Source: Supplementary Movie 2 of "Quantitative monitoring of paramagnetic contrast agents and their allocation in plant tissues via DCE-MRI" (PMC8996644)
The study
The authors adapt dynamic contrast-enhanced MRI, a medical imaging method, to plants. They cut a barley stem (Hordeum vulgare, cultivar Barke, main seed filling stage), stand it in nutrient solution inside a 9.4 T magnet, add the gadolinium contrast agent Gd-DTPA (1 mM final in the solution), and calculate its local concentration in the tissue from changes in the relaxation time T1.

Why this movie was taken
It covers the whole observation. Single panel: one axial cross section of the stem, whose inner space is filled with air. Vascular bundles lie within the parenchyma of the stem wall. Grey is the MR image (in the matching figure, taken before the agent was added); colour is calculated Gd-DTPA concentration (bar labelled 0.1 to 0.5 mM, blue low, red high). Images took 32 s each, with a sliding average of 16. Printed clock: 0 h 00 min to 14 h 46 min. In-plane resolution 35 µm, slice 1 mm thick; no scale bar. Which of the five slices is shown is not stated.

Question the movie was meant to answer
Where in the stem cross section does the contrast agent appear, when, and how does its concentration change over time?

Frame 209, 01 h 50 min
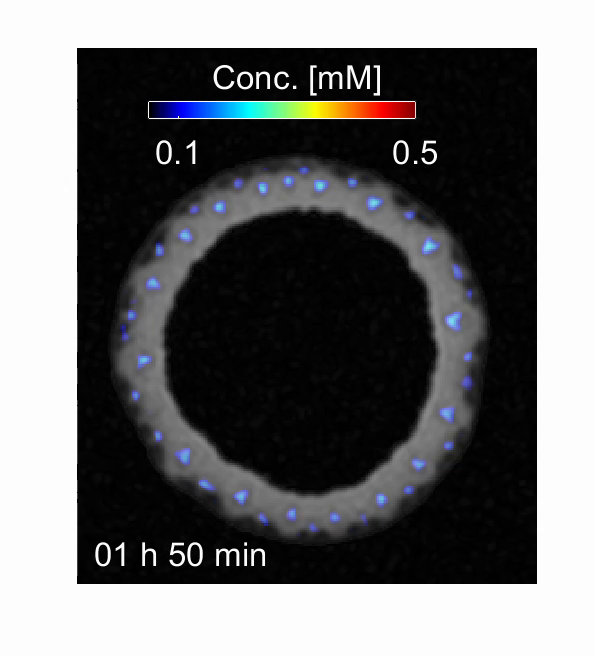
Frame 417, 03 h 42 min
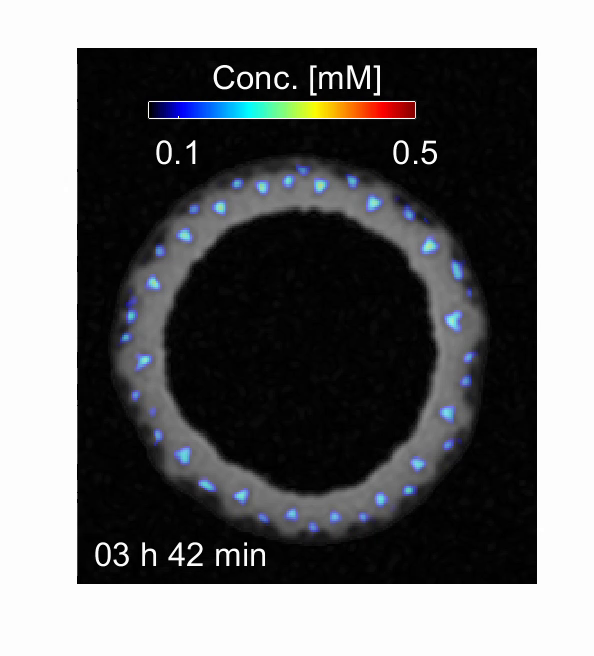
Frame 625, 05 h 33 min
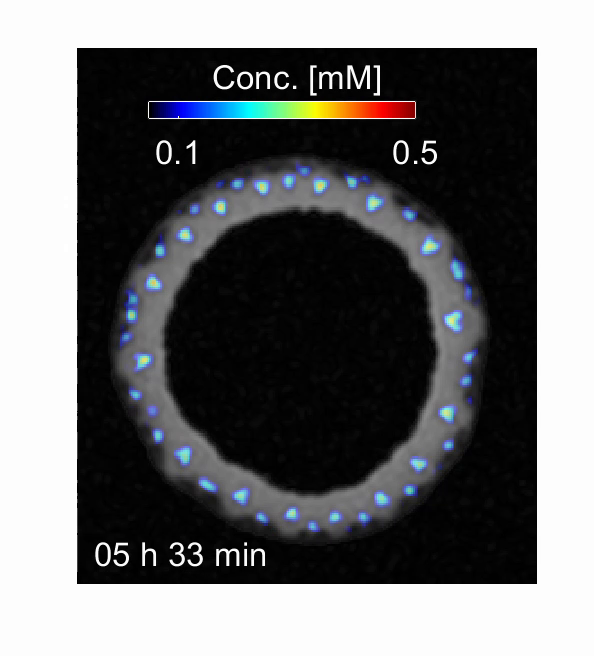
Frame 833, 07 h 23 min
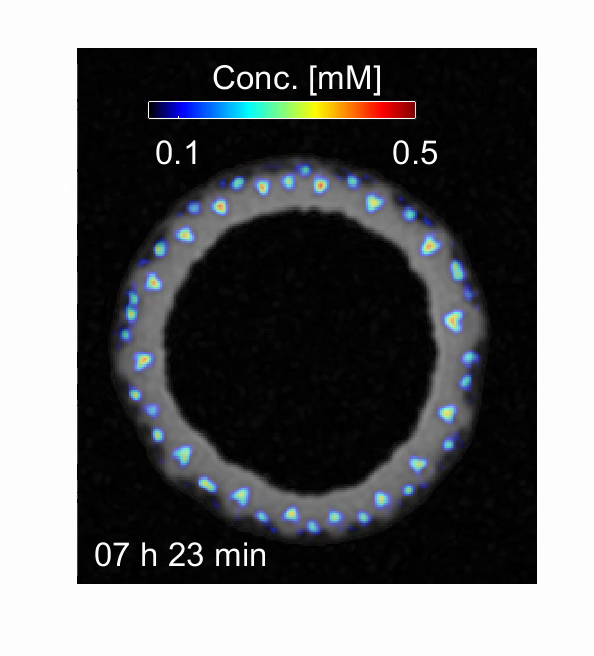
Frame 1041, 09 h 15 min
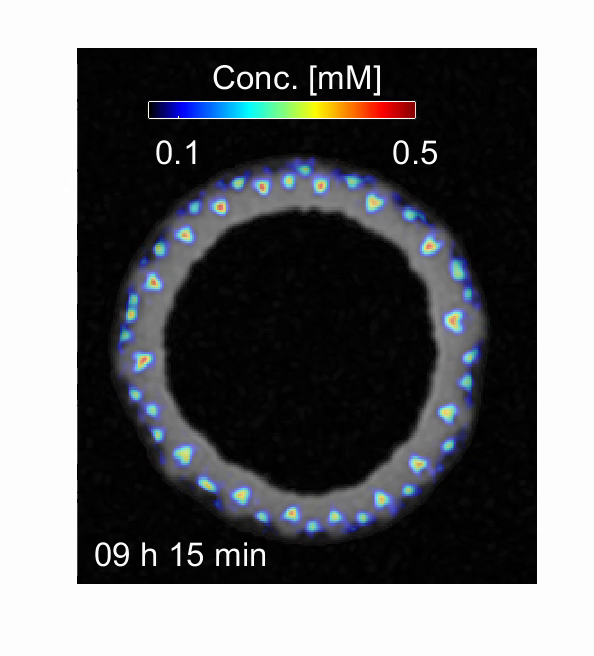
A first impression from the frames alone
Arrival order does not predict final loading: two neighbouring large bundles swap rank. Seen: at 26 min the 9 o'clock bundle is barely detectable while the 7-8 o'clock bundle is clearer. By about 51-75 min they look similar. From about 5-8 h the 9 o'clock bundle is among the hottest, and its core reaches the red end of the scale, while the 7-8 o'clock bundle stays mainly yellow to orange to the end. Inference: early arrival and long-term level are set by different things. Arrival should follow flow speed and path length. The later level may follow open vessel or lacuna volume, wall space, or a slow secondary pool. This weakens the idea in the notes that lagging bundles simply keep a fixed fraction of the leaders, because that ratio averages over bundles that cross.

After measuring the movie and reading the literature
One late stem bundle catches up, then leads
In one cut barley stem, a vascular bundle that received an MRI tracer a few minutes after its neighbour caught up within the hour and finished about 20% higher at its core, but the two held nearly the same total tracer and most bundles around the stem kept their order.

Tests that could not be run come first: no independent recording, no other slices and no measurable anatomy of these two bundles were available. The claim therefore covers one pair in one slice of one stem, and its cause is untested.

The description itself holds. Concentrations recovered from the colour bar reproduce the paper's four arrival times to about two minutes. The 7-8 o'clock bundle receives gadolinium about 4-6 minutes before the 9 o'clock bundle, though the lag vanishes at a 0.10 mM threshold. They are level from roughly 40 minutes to 2 hours, then part. The late bundle's core ends at about 0.47 mM against 0.39 mM, in every core definition tried. Movie 1 gives the same early order but is the same recording.

What happens is better called catch-up followed by divergence. The order changes before about one hour. Between the first-hour plateau and the end, only 2 or 3 of 120 pairs of large bundles exchange levels, and this pair is not among them. The two bundles are also the extremes of the ring, ranking first and last of 16 in 2-8 h slope.

The late gap is mainly one of core height. Whole-bundle means differ by 0.004 mM, and totals by about 8%. Blurring by about a voxel cuts the lead to 9%. Shape and voxel placement matter, although a constant partial-volume factor would not make the ratio change over hours. Drift and T1 error look too small alone.

Does arrival predict loading? Mostly, but loosely. Early bundles have higher one-hour plateaus (rho -0.78) and plateaus predict final levels (rho 0.77). In 77 of 120 pairs the earlier bundle ends higher; in 41 the later one does. Arrival against final level is rho -0.36 (p 0.17), -0.50 (p 0.048) with another core choice, and -0.58 without the 9 o'clock bundle. In the reader's favour, arrival is unrelated to 2-8 h slope and to whole-bundle final level; against, the 1.5-6 h slope leans with arrival.

Early arrival need not mean faster flow: arrival changes smoothly around the ring, so uneven delivery at the cut end remains possible.

The source paper already shows a milder form: bundle d arrives some seven minutes late and ends level with the others. It does not discuss it or plot this pair. No direct precedent appeared in limited searches. I judge it a real, small example of tracer arrival and later loading being only loosely linked.

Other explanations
1) Partial volume / core shape. For: bundles are only a few 35 µm voxels; totals and blur shrink the late gap from about 20% to 4-9%. Against: a fixed fraction should not move the ratio from about 1 to 1.23. About 27% as main cause of the late gap.
2) Baseline-T1 error or nonlinear conversion. For: all values rest on one pre-agent T1 map. Against: a simulated T1 error (1.2 read as 1.05 s) moves the ratio only from 1.21 to 1.30, and it would not start near 1. About 10%.
3) Motion. Centroids shift 1-2 display px of roughly 5 px per voxel. About 5%.
4) Uneven delivery of agent at the cut end as the cause of the arrival lag. For: arrival is ordered smoothly around the ring (p 0.0014) and agent was injected through tubing. Against: slice-to-slice velocities also put a fastest and d slowest, with large errors. Not excluded; concerns only the lag.
5) Colour threshold near 0.1 mM. It makes the lag threshold-dependent, zero at 0.10 mM, but cannot make the late gap. About 3%.

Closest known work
Nearest: PMC8996644 (source, opened): same recording, per-bundle arrival and 15 h curves, bundle d late but equal at the end. Left as new: one pair in which the late bundle goes on to exceed the earlier one, and the ring-wide count.
PMC9228485 (opened, passages only): gadolinium chelate fed to maize; accumulates in nodal plexuses, attributed to apoplastic passage through walls. Same tracer class and the idea that local structure sets accumulation; no bundle-by-bundle arrival-versus-loading comparison in the passages read.
PMC6904565 (abstract opening only, not opened): grapevine flow MRI, sap flow not predicted from vessel diameter; related point on flow, no tracer loading. PMC4391271 (not opened): dye perfusion to mark conductive Arabidopsis vessels. No direct report was found in the searches, which cover openly licensed titles and abstracts only.

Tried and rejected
First colour model (fixed grey blend) gave residuals above 50 grey levels and was replaced. One conversion run gave no output and was rerun. That the swap is an ROI choice: rejected for core ROIs, but whole-bundle totals nearly equalise. Drift and T1 error: too small alone. That arrival fails to predict loading in general: only partly held; over all 38 detected bundles arrival-final is rho -0.53, p 0.0007, confounded by bundle size. That late slope is independent of arrival: holds for 2-8 h, weaker for 1.5-6 h. That the pair swaps rank after the first-hour plateau: rejected, only 2-3 of 120 pairs do and this is not one. Anatomical cause: looked for in Fig. 3C, not measurable.

